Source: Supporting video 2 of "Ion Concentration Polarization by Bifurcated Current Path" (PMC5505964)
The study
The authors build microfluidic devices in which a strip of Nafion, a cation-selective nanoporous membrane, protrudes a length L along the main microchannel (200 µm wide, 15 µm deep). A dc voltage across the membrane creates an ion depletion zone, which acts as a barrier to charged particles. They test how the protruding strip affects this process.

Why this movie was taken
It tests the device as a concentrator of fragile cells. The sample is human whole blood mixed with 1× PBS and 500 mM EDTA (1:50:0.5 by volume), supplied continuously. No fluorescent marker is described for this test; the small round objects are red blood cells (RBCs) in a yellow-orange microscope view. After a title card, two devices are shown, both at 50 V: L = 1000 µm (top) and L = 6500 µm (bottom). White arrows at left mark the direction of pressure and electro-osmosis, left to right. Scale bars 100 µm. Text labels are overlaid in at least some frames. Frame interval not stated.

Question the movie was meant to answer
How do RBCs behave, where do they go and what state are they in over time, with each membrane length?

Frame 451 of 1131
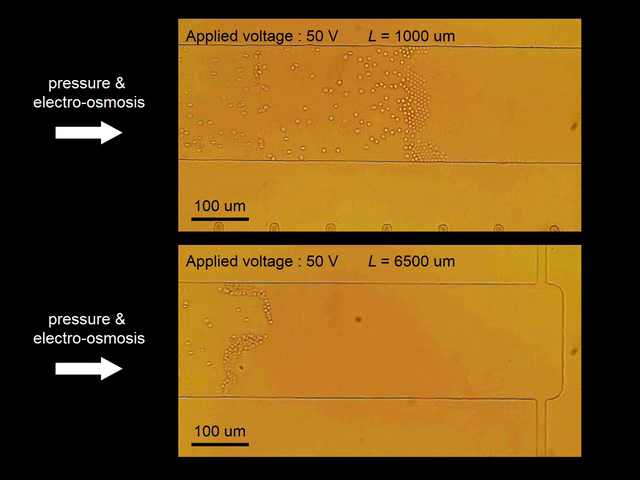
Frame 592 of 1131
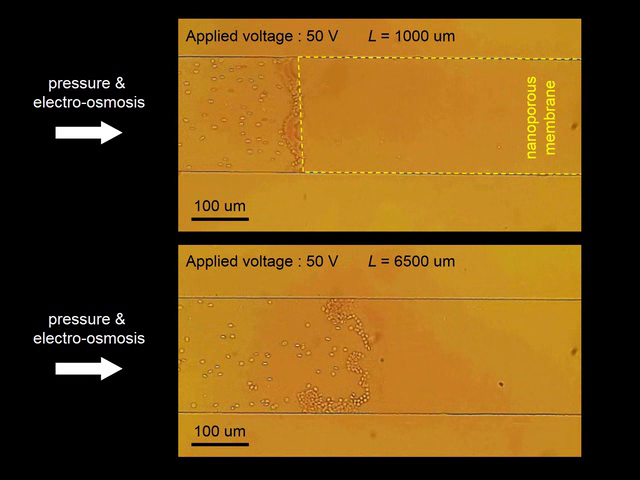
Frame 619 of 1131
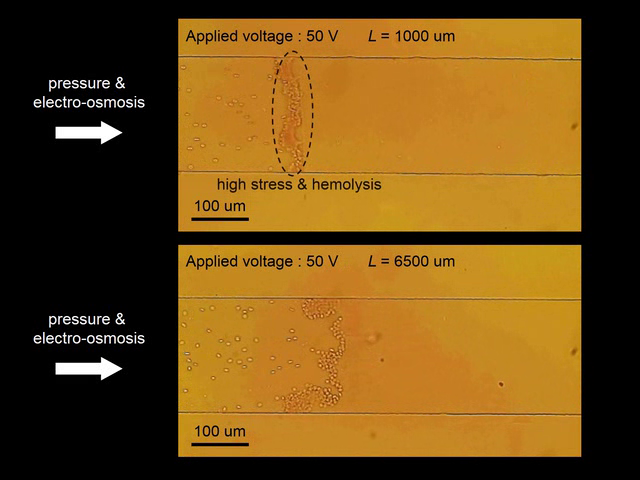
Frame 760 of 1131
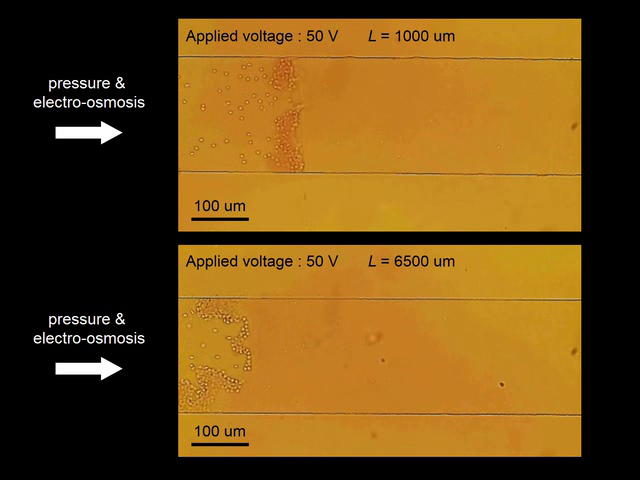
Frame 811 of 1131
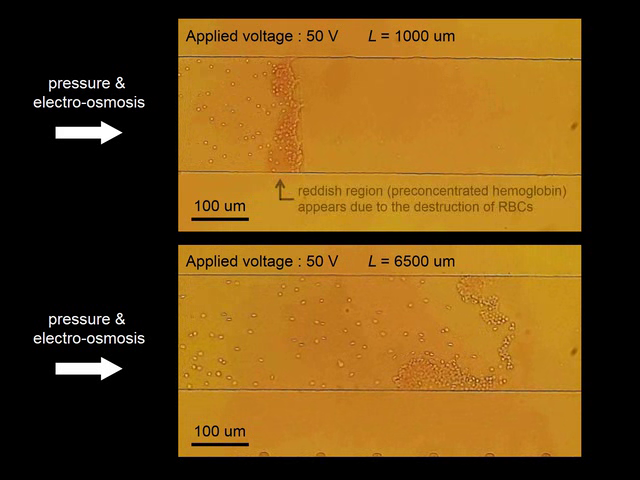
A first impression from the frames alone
Incoming red cells change appearance before they reach the barrier. Seen: early free cells are mostly broad rings with a distinct centre (121-162). From about 451 to 645 many are ovals with the long axis along the channel. From about 760 to 1129 most look smaller, rounder and bright-centred. These cells have not yet joined the band, so contact with it cannot explain the change. Known: discs tilt in flow and fields, and red cells can sphere when pH, plasma content or osmolarity changes. Inference: cells first align with the field or flow, then either relax as current falls or arrive already altered, for example by electrode-driven pH change or ageing in dilute EDTA-PBS. Damage at the tip could then partly reflect pre-weakened cells. A focus or flow-depth change is the main alternative.

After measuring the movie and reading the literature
Red cells round up before reaching the barrier
In one run of the short-membrane device, free red blood cells turned from elongated discs into small uniform round cells before touching the damaged band, and the change was seen first near the band and later farther upstream; its cause was not tested.

The limits come first. This is one run per device, with no pH, current or conductivity measured in blood, no voltage-off run and no z-stack. The cause is untested.

The first reader saw free red cells change from broad rings to lengthwise ovals to small round cells. All three appearances are real, but the first step is largely a change of place. The stage moved to the membrane tip around frames 427-450. In the same frames, 56-71% of cells upstream of the tip are lengthwise ovals, against 6-21% over the membrane. Flow or field could align them. The ovals persist at 12 s in Figure 6, although current in cell-free buffer collapses at about 4 s, which favours flow.

The second step happens at a fixed view around frames 700-750. Ovals fall from 58-75% to about 15%, and length from 7.0 to 6.2 pixels. Large round discs and very thin cells both nearly vanish and sizes become uniform, as expected for spheres and not for discs that only lost their alignment. Walls stay equally sharp and speed hardly changes, though cell depth was not measured. The long-membrane panel shows no step, but it also differs in current and position.

Tracking shows the change within cells: 30 of 34 shortened in this window, against 23 of 43 just before; by more than half a pixel, 17 of 34 against 1 of 43. Away from the band it is 17 of 23 against 8 of 19. Against this, aspect ratio within tracks did not reach significance and slight shortening occurs in other windows.

Cells near the band change before those farther upstream in all four fits. Two of four intervals touch zero, so a simultaneous change is disfavoured, not excluded. A step carried in by the flow is rejected in 79-80 of 80 resamples. Yet after frame 760 cells enter the view already round, and a delayed, strengthening effect from the inlet could mimic the order.

A disturbance spreading from the tip is my preferred reading, at about 55%. It precedes visible hemoglobin. What it consists of is unknown. Drift of hydroxide or other anions seems too slow at the published buffer current (inference); back-mixing is possible but not shown.

The paper reports a shape change only on contact with the depletion boundary and does not mark the upstream cells in Figure 6. Sphering is a known kind of change. What remains new is that it happens before contact, and in what order.

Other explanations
Cells arrive already altered (ageing, EDTA, inlet electrode): a step carried with the flow is rejected (79-80 of 80 resamples), cells change in view, and the other device shows no step. But after about 760 cells do enter the view round, and a delayed effect of rising dose from the inlet is not excluded. About 20%.

Relaxation of orientation as current falls: against, large round discs fall to 0.3%, and in cell-free PBS the current collapses once at about 4 s, whereas ovals remain at 12 s. For: alignment is lost. About 10%.

Change of cell depth or focus: against, walls stay sharp. For: cell depth was not measured and could alter the halo and apparent size. About 12%.

Motion blur: against, speed barely changes. About 2%.

Osmotic swelling at the depletion boundary (the authors' mechanism): described on contact; a dilute layer spreading upstream is not excluded and would be one form of the tip-origin reading. About 10% of the total.

Visible hemoglobin as the agent: against, its measured edge is at x of about 270 at frame 721 and 248 at 1121, while cells at x of about 210 rounded at about 725. Small red patches within the band earlier were not resolved by that measure. About 5%.

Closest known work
Nearest, opened: PMC5505964 (the source): loss of biconcave shadow when cells meet the boundary. Left as new: rounding of free cells before contact, and its order in space.
PMC7231315 (opened): pH changes are a known problem of ICP devices; no blood cells.
PMC6187760 (opened): pH peak at a depletion boundary, on a scale of micrometres; no cells.
PMC7073578 (opened): models water splitting at ion-exchange membranes; no cells.
PMC11545479 (opened): RBCs at pH 6.4 or 8.4 for 30 min to 7 h become echinocytes; slower and another form.
PMC6523307 (opened): AC electrical lysis of diluted blood; no upstream rounding in the passages read.
PMC11854928, PMC11987960 (openings only): chemical shape change linked to hemolysis. Red-cell sphering itself is a known kind of change.

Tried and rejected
Step carried with the flow: rejected. Motion blur and global defocus: rejected (a first wall measure in a check used the wrong box). Reading 162 to 451 as time alone: rejected, the stage moved. Restriction to cells by the lower wall: not needed. First red-edge measure spoiled by the panel edge, redone. Hydroxide or other anions drifting upstream, favoured in my first draft: downgraded after Figure 5b. My earlier statement that a simultaneous change is excluded: narrowed, since two of four track-level intervals touch zero. Frame interval unknown and only every second frame available.

